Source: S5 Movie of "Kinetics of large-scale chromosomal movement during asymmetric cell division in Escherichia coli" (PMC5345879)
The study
The authors use E. coli lacking three genes that help place the division site (ΔslmA ΔminC ΔzapB), so that cells often divide off-centre and the division plane can fall over the nucleoid (the chromosome mass). They film live cells and measure the share of DNA label on each side of the division plane. FtsK is a DNA-pumping motor protein anchored at the division site.

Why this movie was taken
It tests the role of FtsK. The cell carries the three deletions plus ftsK K997A, a mutation that disables ATP binding and DNA pumping by FtsK. Two panels show the same field, each over a grey phase contrast image: top, DAPI, a DNA dye (blue); bottom, HupA-mCherry, a DNA-binding protein (red). Cells grow under M9-glycerol agarose at 28°C. The printed clock runs from -32 to 60 min over 24 frames, about 4 min apart; what defines time zero is not stated for this movie. Scale bar 2 µm.

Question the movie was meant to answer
In a cell with non-pumping FtsK, how are the two nucleoid labels distributed along the cell over time, and does their distribution between the two sides of the division plane change?

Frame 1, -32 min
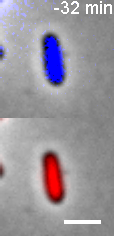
This E. coli cell is early in its cycle, probably newborn or not long past birth: it is a rod about 2.8 µm long with smooth sides and no constriction, so no division plane can be assigned yet. Its chromosome forms one nucleoid running almost pole to pole. HupA-mCherry, a subunit of the nucleoid protein HU, shows an unbroken mass along the cell axis, weaker toward one pole. Its display is saturated along much of the nucleoid's middle, and DAPI even more widely, so a shallow gap between separating sister chromosomes could be hidden; the extent is clear, the internal distribution is not.

Normally, MinC blocks FtsZ assembly near the poles, SlmA blocks it over the nucleoid, and ZapB helps link the division ring to the chromosome terminus through MatP. Without all three, the ring can form off-centre and over DNA. In other work, FtsK hexamers at the septum use ATP to pump DNA, guided by oriented sequences toward the terminal dif site, clearing DNA from the closing septum. The K997A motor cannot pump, although FtsK's membrane domain should still support division. The test is whether DNA lying across a future septum still shifts between compartments, through segregation or other forces, or stays where closure catches it.

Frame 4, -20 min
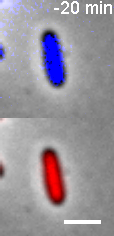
The cell is elongating steadily and its chromosome is spreading with it, with no sign yet of division. Over these 12 min the rod lengthens by roughly 10%, to a little over 3 µm. If that rate held, its length would double in a little under an hour and a half, plausible for glycerol medium at 28°C. The sides stay smooth, so wall synthesis is still lengthening the cylinder with no visible inward growth of a septum. An FtsZ ring could already be assembled, but it is not labelled here.

HupA-mCherry still forms one unbroken nucleoid that extends as the cell does, remaining weaker toward the same pole and leaving the cell tips DNA-poor. Replication is probably under way, with sister chromosomes too close to resolve, but total DNA cannot be read from these displays. Because pumping by FtsK is expected at the septum, the K997A defect has had little opportunity to show itself; this stretch is a pre-constriction baseline.

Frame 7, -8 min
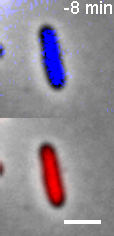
The cell is still in its elongation phase, and the chromosome is stretching with it rather than separating into two visible masses. The rod gains roughly 13% over these 12 min, reaching about 3.4-3.5 µm at nearly constant width. Taken with the previous interval, that corresponds to a doubling time of about 75 min, within the error of reading such blurred ends. The side walls remain smooth, so septal wall synthesis has not visibly begun to pinch the cell.

HupA-mCherry remains a single continuous nucleoid, still weaker toward the same pole. Its signal is now largely unsaturated, so the lack of a deep gap is better evidence than before that no two separate masses exist. The slope toward one pole could reflect less DNA there, looser packing or a slight tilt of the cell, so it is not yet evidence of unequal partitioning. DAPI thins near that pole and then recovers, too briefly to count as DNA movement. Sister chromosomes are probably being replicated and moved apart within this unresolved mass, by processes that do not need FtsK pumping.

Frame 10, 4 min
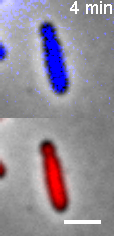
The cell has begun dividing, and it has chosen a site close to one pole instead of mid-cell. A notch is barely suggested at 0 min and clear at 4 min, about 0.7-0.8 µm from the DNA-poorer end of a rod now about 3.9 µm long, marking off roughly a fifth of its length. Time zero may therefore be the onset of constriction. Loss of MinC alone may not explain a ring this near a pole: in slow-growing cells lacking only the Min system and SlmA, polar divisions are very rare, and they become more common once the ZapB link to the chromosome terminus is also lost (PMC4125044). All three deletions probably contribute here, and septal wall synthesis is now drawing the envelope inward. This also suggests that non-pumping FtsK still supports constriction.

The septum is forming over the nucleoid: HupA-mCherry runs through the neck into the small compartment, and DAPI is present there too. HupA has become dimmer in that compartment, with a sharper step at the neck. Some DNA may be withdrawing without FtsK pumping, but narrowing of the cell could also lower the signal, so net transfer is not yet established.

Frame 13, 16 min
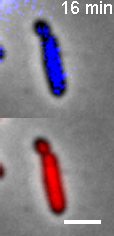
The septum is closing in on the chromosome, and the small polar compartment still holds DNA. The notch becomes a deep waist, the compartment rounds up and begins to tilt against its larger sister, and the whole cell still grows, reaching about 4.2 µm. Septal wall synthesis is thus well advanced despite the FtsK motor defect, though these images cannot show whether the membranes have sealed.

HupA-mCherry stays in the compartment as a compact, dimmer mass on the septal side, with little sign of progressive loss after 4 min. This weakens my earlier suggestion of withdrawal; narrowing at the neck may explain much of that step. DAPI thins more obviously there and at the neck, but it also thins in the large compartment and the neighbouring cell, so fading dye signal or bleaching probably contributes. DNA probably still spans the neck, held without pumping, but slow movement too small to see remains possible.

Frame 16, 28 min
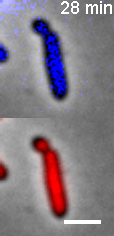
The cell is completing an off-centre division with DNA still shared between both sides, and the small side's share is not draining away. The small polar compartment bends further against its sister at the waist, as expected when little septal wall still holds them in line. The cell lengthens to about 4.5-4.6 µm. Most of the new length is in the large compartment, but the small one also enlarges by nearly a tenth in area, about in proportion to its size, so it is still growing.

HupA-mCherry persists in the small compartment as a compact mass against the septum, leaving the old pole DNA-poor. It is about a tenth brighter than at 16 min, and its part of the cell's total HupA stays near one tenth, which further weakens my early idea of withdrawal. DAPI also remains there and faintly at the neck, while its patchiness varies along the whole cell and so does not show transfer.

The position beside the septum suggests a chromosome arm or loop still tethered through the neck, which a working FtsK motor might have pumped across. Whether DNA truly crosses, or the membranes have sealed, is below this resolution.

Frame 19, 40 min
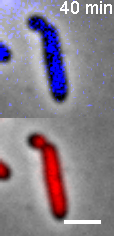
The cell is finishing its polar division with the small compartment's DNA still in place, so the partition has held for over half an hour without FtsK pumping. HupA-mCherry remains there as a distinct mass at about its earlier brightness, still near one tenth of the cell's total, and a darker gap marks the neck. The mass keeps its distance from the septum and leaves the old-pole end DNA-poor, so neither export to the larger side nor pulling toward the neck is visible. DAPI at the neck disappears and returns within minutes, so it cannot show whether DNA bridges the septum.

The sisters hinge further, so that their long axes now meet at roughly 60° to a straight line, while the large compartment's septal end rounds into a new pole. Growth of the long sister against the agarose probably drives this around a thin remaining connection. That sister adds roughly 9% over these 12 min, with no sign of slowing, and the small one perhaps half as much, a difference close to the measuring error. Membrane sealing remains unresolved.

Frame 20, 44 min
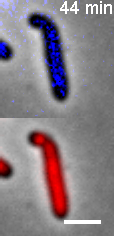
The sisters hinge further while the DNA partition holds: within these 4 min their long axes swing from roughly 60° to more than 70° apart, and the small polar compartment keeps its DNA, with no sign of net export to the larger sister. HupA-mCherry remains there as a compact, rounded mass, somewhat brighter than before but still near one tenth of the cell's total, and the signal is still dimmer at the neck. That is what a septum closed, or nearly closed, around a share of DNA would look like without FtsK pumping, although a thin DNA strand through the neck would be invisible here.

DAPI drops clearly in both compartments, but it also drops in the neighbouring cell and the agarose, so it reports a field-wide change in detection, not DNA loss or transfer.

The outer outline now looks smoother, with less of a notch, because a DNA-poor shoulder at the large sister's septal end fills it. Septa are not known to reopen this way, so the sisters have probably rolled or slid until their ends overlap; that or a focus change could also lift the small compartment's HupA signal and the faint signal at its neck. Membrane sealing remains unresolved.

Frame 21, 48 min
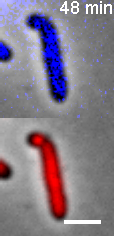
The large sister shows the first hint of another division: its wall narrows faintly about 1.5 µm from its far pole, where no notch stood out at 44 min. HupA-mCherry is still nearly continuous across that point, so any pinch would be starting over the nucleoid, and a dent this shallow is not yet proof of a septum.

The first partition has not changed: the small polar compartment keeps its compact HupA mass beside the septum, a little brighter again, and the old-pole end stays DNA-poor. The signal is still weaker at the neck, so no DNA is visibly leaving. This is now more than 40 min after constriction became visible, which fits a share of chromosome that non-pumping FtsK cannot move, whether it is sealed in or still tethered by a strand too thin to see.

DAPI becomes stronger in both compartments, but also in the neighbouring cell and the agarose around them, so this is a change in detection across the field and not new DNA or transfer. The sisters stay sharply bent with no clear growth over these 4 min, and still attached or pressed together, so sealing remains unresolved.

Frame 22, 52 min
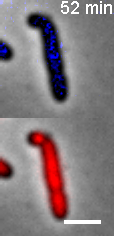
The large sister is probably starting a second division. HupA-mCherry, nearly continuous there at 48 min, now narrows and dims by about a quarter about 1.5 µm from the far pole, roughly a third of that sister's length, and the faint dent seen there at 48 min has deepened. Septal wall synthesis pinching over DNA would explain both, and an off-centre site suits a cell lacking MinC, SlmA and ZapB. Sister nucleoids separating could also thin the signal, so the dimming alone is not decisive. HupA still crosses the waist.

At the first septum, the partition holds: the small compartment keeps its compact HupA mass at similar brightness, with a weaker neck, so no net transfer without FtsK pumping is visible. DAPI falls sharply in both sisters, the neighbouring cell and the agarose alike, so this is another field-wide change in detection, not DNA loss.

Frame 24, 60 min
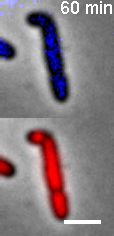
The large sister is now very probably dividing again, about a third of the way in from its far pole. The HupA-mCherry narrowing I described tentatively at 52 min persists at 56 min and sharpens by 60 min into a narrow, dim band, with a matching indentation in the cell edge. Septal wall synthesis probably drives this pinch, supporting the idea that FtsK K997A cells can still start constriction. Substantial nucleoid lies on both sides, and faint HupA at the waist leaves open whether sister chromosomes have separated there or DNA still crosses.

At the first septum, the small compartment keeps its compact HupA mass to the end, about a tenth of the cell's total, with no progressive dimming or net export nearly an hour after constriction appeared. The sisters' long axes now lie almost at a right angle. That fits DNA left stranded without FtsK pumping, though this movie alone, lacking a pumping control, cannot prove the cause. DAPI partly recovers in both sisters, the neighbour and the agarose, so it shows no redistribution. Membrane sealing remains unresolved.

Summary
This E. coli cell divides across its chromosome, and with non-pumping FtsK it keeps DNA on both sides of the septum. From -32 to -4 min the rod elongates, and HupA-mCherry shows one continuous nucleoid, weaker toward one pole. By 4 min the division machinery is constricting the envelope near that pole, cutting off about a fifth of a 3.9 µm cell. Loss of MinC and SlmA, which normally block FtsZ assembly near poles and over DNA, together with loss of the ZapB link to the chromosome terminus, probably permits this site; in other work polar division is very rare until that link is also removed (PMC4125044). The waist deepens by 16 min and the sisters then hinge, to roughly 60° by 40 min and almost a right angle by 60 min. The small compartment keeps its HupA mass to 60 min. The large sister shows a faint dent about a third of the way from its far pole at 48 min; HupA dims there from 52 min, and by 60 min a second constriction is very likely. In other work, FtsK pumps DNA across closing septa, guided by oriented sequences; here K997A removes that motor, yet constriction proceeds.

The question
Largely answered for this cell. Before constriction, both labels extend along most of the cell. After it, the larger share stays in the large sister and a smaller share in the polar compartment. That share of displayed HupA is about 8% at 4 min, 9-10% from 8 to 24 min, 10-11% from 28 to 44 min and 11% from 48 to 60 min, so there is no export and at most a slight rise. Total HupA rises in both sisters as they grow, so much of the small mass's brightening probably follows growth; a shift of the neck, rolling of the sisters, clipping of the brightest nucleoid, compaction or slight DNA import could explain the rest. DAPI agrees that DNA remains on both sides, but its saturation and field-wide fluctuations prevent measuring shares. For comparison, a cell of the parent strain with working FtsK (S1 Movie) roughly doubles its small side's HupA share within about half an hour of late constriction, so pumping, if that is the cause, can fill a small compartment as well as empty one. Another such cell (S3 Movie) keeps its HupA share nearly constant, so one static cell cannot establish that the FtsK defect caused this retention.

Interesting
1. The small compartment's HupA mass brightens and lies toward the septum, leaving the old pole DNA-poor. DNA tethered through the neck or local compaction could explain this. The position is clear, the mechanism a guess. Labelled chromosomal loci, unsaturated total HupA intensity and a membrane-sealing test (photobleaching a cytoplasmic protein on one side) would separate these from DNA import.

2. The small compartment, with only a tenth of the HupA signal, still enlarges nearly in proportion to its sister from 16 to 40 min (about 15% against 18% in area), then shows little gain until 56 min while the large sister keeps growing. Proteins inherited at division may sustain it for a time, and missing genes may then limit it. I am moderately sure of the early growth and unsure of the pause, because the sharp bend shifts the boundary between sisters. Fluorescent D-amino acid pulses, locus labels and longer filming would test it.

3. The large sister appears to constrict again about 44-48 min after the first constriction became clear, while the sisters remain in contact. Its FtsZ may reassemble quickly, or a second ring may already have existed. The constriction is very likely, its origin unknown. Labelled FtsZ and chromosomal loci would show ring timing and whether DNA crosses.

